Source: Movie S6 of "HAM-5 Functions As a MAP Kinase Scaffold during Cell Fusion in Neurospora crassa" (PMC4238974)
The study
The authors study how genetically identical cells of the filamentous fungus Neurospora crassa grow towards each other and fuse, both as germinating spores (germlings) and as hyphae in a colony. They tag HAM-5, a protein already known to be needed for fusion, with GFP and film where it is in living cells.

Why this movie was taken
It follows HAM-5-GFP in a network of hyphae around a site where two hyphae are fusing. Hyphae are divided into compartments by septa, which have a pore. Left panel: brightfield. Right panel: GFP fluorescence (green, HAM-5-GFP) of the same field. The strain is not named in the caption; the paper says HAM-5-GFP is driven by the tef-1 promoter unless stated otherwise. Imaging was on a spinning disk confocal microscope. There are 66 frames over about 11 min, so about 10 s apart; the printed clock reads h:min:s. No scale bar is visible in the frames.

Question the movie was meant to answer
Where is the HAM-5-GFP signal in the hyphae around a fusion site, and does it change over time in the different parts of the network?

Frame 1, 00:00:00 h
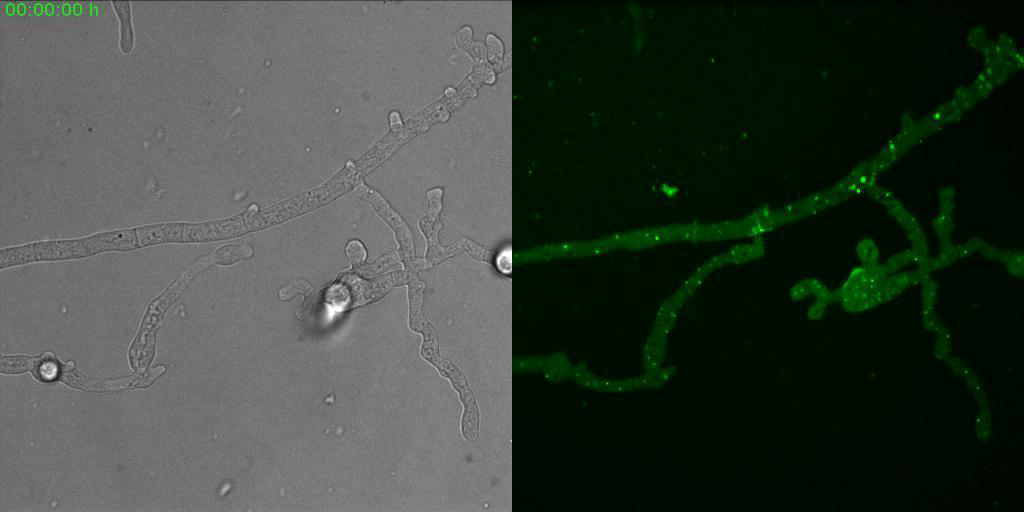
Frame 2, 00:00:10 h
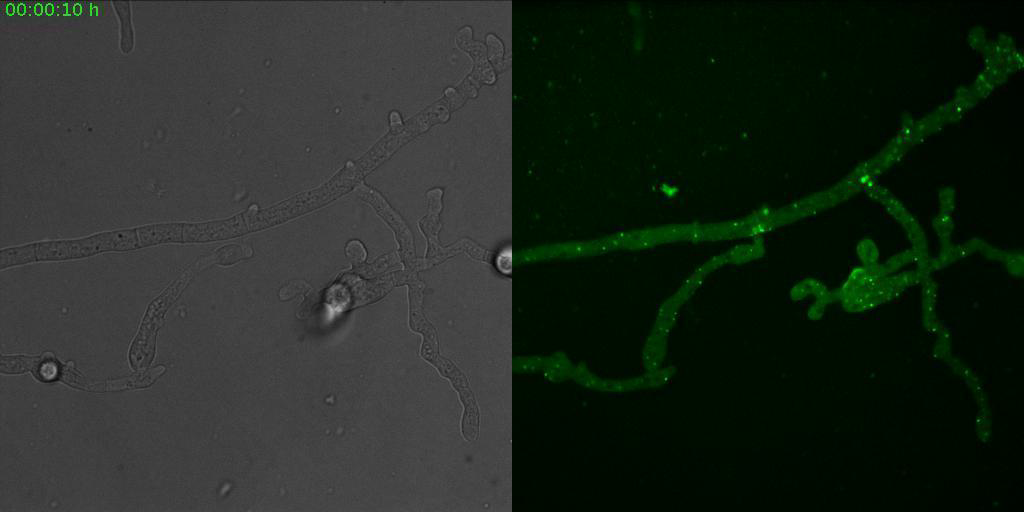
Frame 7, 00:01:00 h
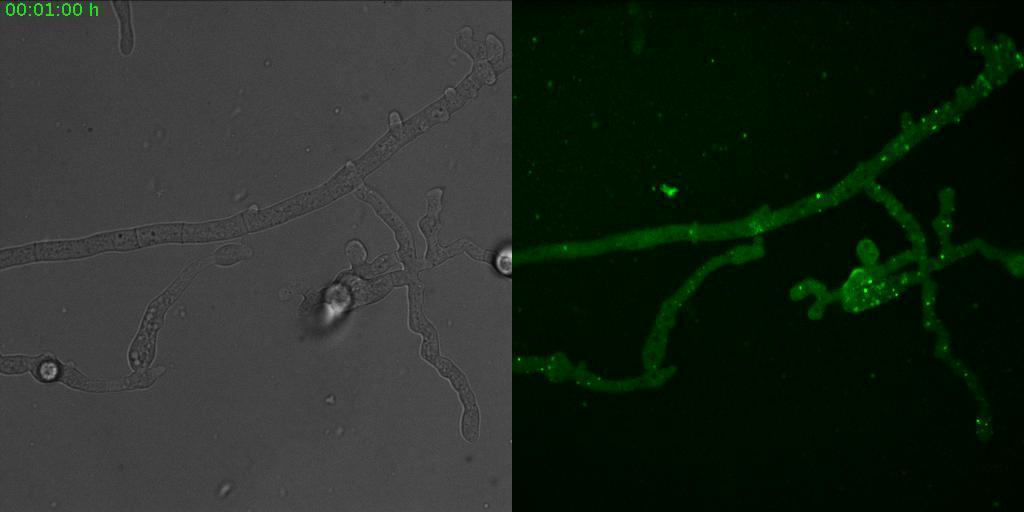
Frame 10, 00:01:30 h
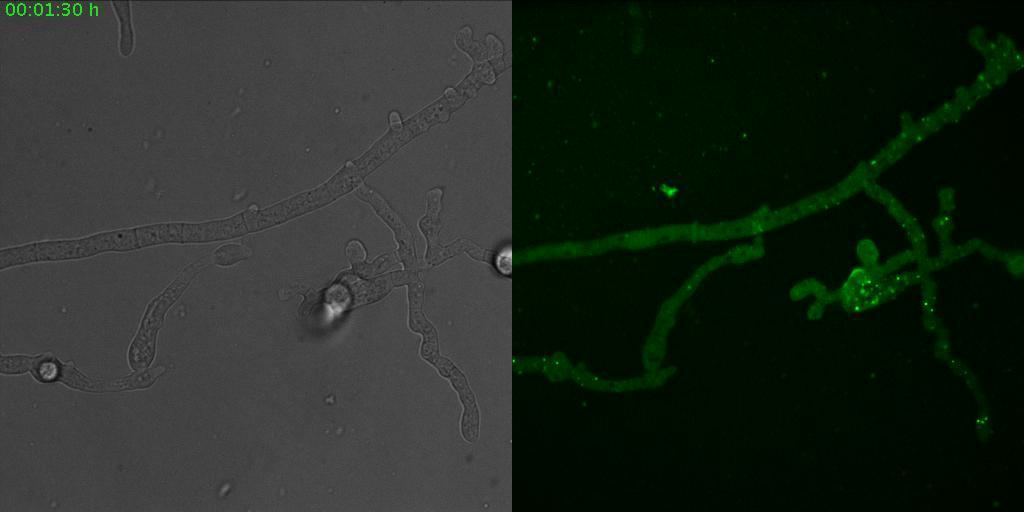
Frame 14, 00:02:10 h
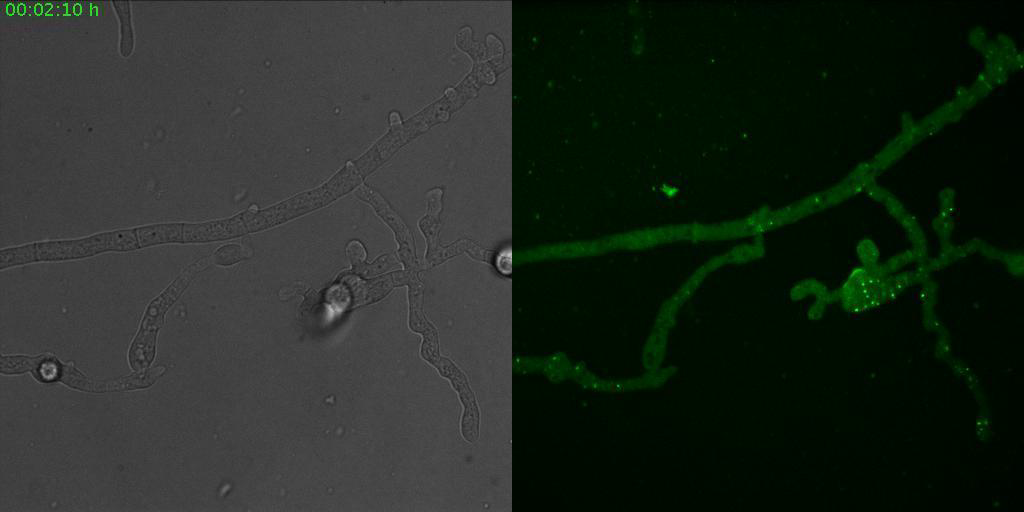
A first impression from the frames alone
HAM-5 assembles and disperses repeatedly along whole hyphal stretches, staggered along the trunk. Seen: puncta are lost first beyond the bridge (by about 1:00), then between bridge and side branch (about 1:30), then past the branch (about 2:10-2:20). They return in the same order (about 3:20, 4:00, 4:20-5:00). A second return starts beyond the bridge at about 9:30-10:00 and reaches the middle stretch by 10:40-10:50. These are mature compartments far from any tip, so the switching is not confined to the fusion contact. Inference: a travelling signal or coupled oscillators pass along the hypha through septal pores. The second loss is less ordered, which argues against a rigid wave.

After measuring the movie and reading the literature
Fusion-protein clusters switch on sequentially along one hypha
In one fungal hypha, clusters of the fusion protein HAM-5 formed and dissolved later and later toward one end, with a delay of about a minute and a half, but a second hypha pair filmed for eight cycles switched almost everywhere at once.

First, what speaks against a general claim. In the paper's other long hyphal movie (S5, eight pulses, period 7.2 min) HAM-5 puncta came and went with no consistent direction: -1.9 s per 100 px, interval -5.5 to 1.7. The same test recovered artificially injected lags of 16 and 7 s per 100 px, so a stagger like the one here would have been seen. The finding therefore stands for one trunk hypha.

In that trunk, puncta do disperse and reassemble along whole stretches, far from any tip. The source paper already reports this and plots this very field in Figure S7. What it does not report is order. With septa masked, the first return begins at frames 20-22 left of the bridge, 24 between bridge and branch, 26-29 past the branch and 32 at the far end; medians also rise. In steady focus the lag is 15 s per 100 px over the trunk. It comes from the part right of the bridge (23 s per 100 px); left of the bridge none is measurable. The second return again starts on the left (frame 59), reaches the middle at 64 and the branch at 66 when the film ends, with few spots. The first loss is early on the left, but its middle and far stretches are not in the order the reader gave; the second loss is loosely ordered.

Both appearance and disappearance move later to the right, which a sensitivity gradient would not give. The sign holds at five detection thresholds. A cruder linear fit to averaged punctateness was not significant in any of four transitions. A focus jump at frames 17/18 blurs the left-hand start, but not the lag right of the bridge.

The main rival is cytoplasmic flow: puncta drift rightward and collect near a septum. Resolved drift is 6-8 px per frame, against about 43 px per frame or more for the front, but flow was poorly resolved in frames 18-34. Flow is disfavoured, not excluded. Incidental offsets between compartments also fit one full pulse.

Cause is untested. A signal through septal pores and coupled oscillators remain conjecture. Calcium signals in Aspergillus travel at a similar speed and slow at septa, which is only a lead. I found no printed report of a phase lag of this scaffold along a hypha, though one HAM-5 paper could not be opened. Deciding it needs several fusions filmed for an hour at 5-10 s, labelled nuclei, z-stacks and an inhibitable MAK-2.

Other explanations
1. Rightward cytoplasmic flow carrying puncta-rich cytosol. For: same direction; bright puncta drift right and collect near the septum at 341; the paper names flow as an influence. Against: resolved drift is 6-8 px/frame in frames 47-66, while the right-hand lag of 23 s/100 px corresponds to about 43 px/frame and the whole-trunk fits to 60-135. Flow in frames 18-34 was not significant over the long search, so it is disfavoured, not excluded. About 30%.
2. Separate compartment rhythms with incidental offsets. For: Movie S5 shows no lag; only one full pulse here; second loss is out of order; left compartments show no lag. Against: several successive stretches are in order. About 20%.
3. Focus/detection artefact. For: focus step at 17/18. Against: lag right of the bridge persists in frames 22-43 (21.3 s/100 px, 15.5-26.0); the neighbouring cell cluster changes in the opposite sense in the same frames. About 5%.
4. A wave radiating from the contact. Against: second return is first counted in the left stretch. Movie S5 lag versus distance from bridge p=0.06, not significant.

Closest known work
Nearest: PMC4238974 (opened at passages, source; figures viewed). Same movie and oscillation, presented as coordinated. New here: only the measured delay in this trunk.
PMC4239118 (opened at passages): HAM-5-GFP puncta, septa and tips oscillate with 3-5 min period; no sequential timing along hyphae in the passages returned.
PMC9991499 (opened at passages): calcium signals move along Aspergillus nidulans hyphae at about 4-5 um/s and slow at septa; similar speed, different molecule, stimulus and fungus.
PMC10522335 (opened at passages): SofT oscillations and a coupled-oscillator model between hyphae; not lag along a trunk.
PMC13075794 (opened at passages): EOP-1 oscillates in solitary germlings; not hyphal compartments.
PMC6455062 (opened at passages): review; tip oscillations.
PMC11189396 (abstract only): circadian synchrony along hyphae, hours.
PMC4858782 (HAM-5/HAM-14): not available, unchecked.

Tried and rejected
Step fits per 28 px bin: too noisy, many at window edges. Linear-lag fit to bin-averaged punctateness: not significant in 4 of 4 transitions. Movie S5 apparent outward spread: not significant when re-binned (p 0.20, 0.23, 0.06). Fast-flow search to 90 px/frame: no significant fast peak; low drift peaks also not significant in frames 18-34. Smooth lag versus steps at septa: not separable. My earlier idea that Movie S5 was too coarse to detect the lag was wrong: the injected-lag control recovers it.

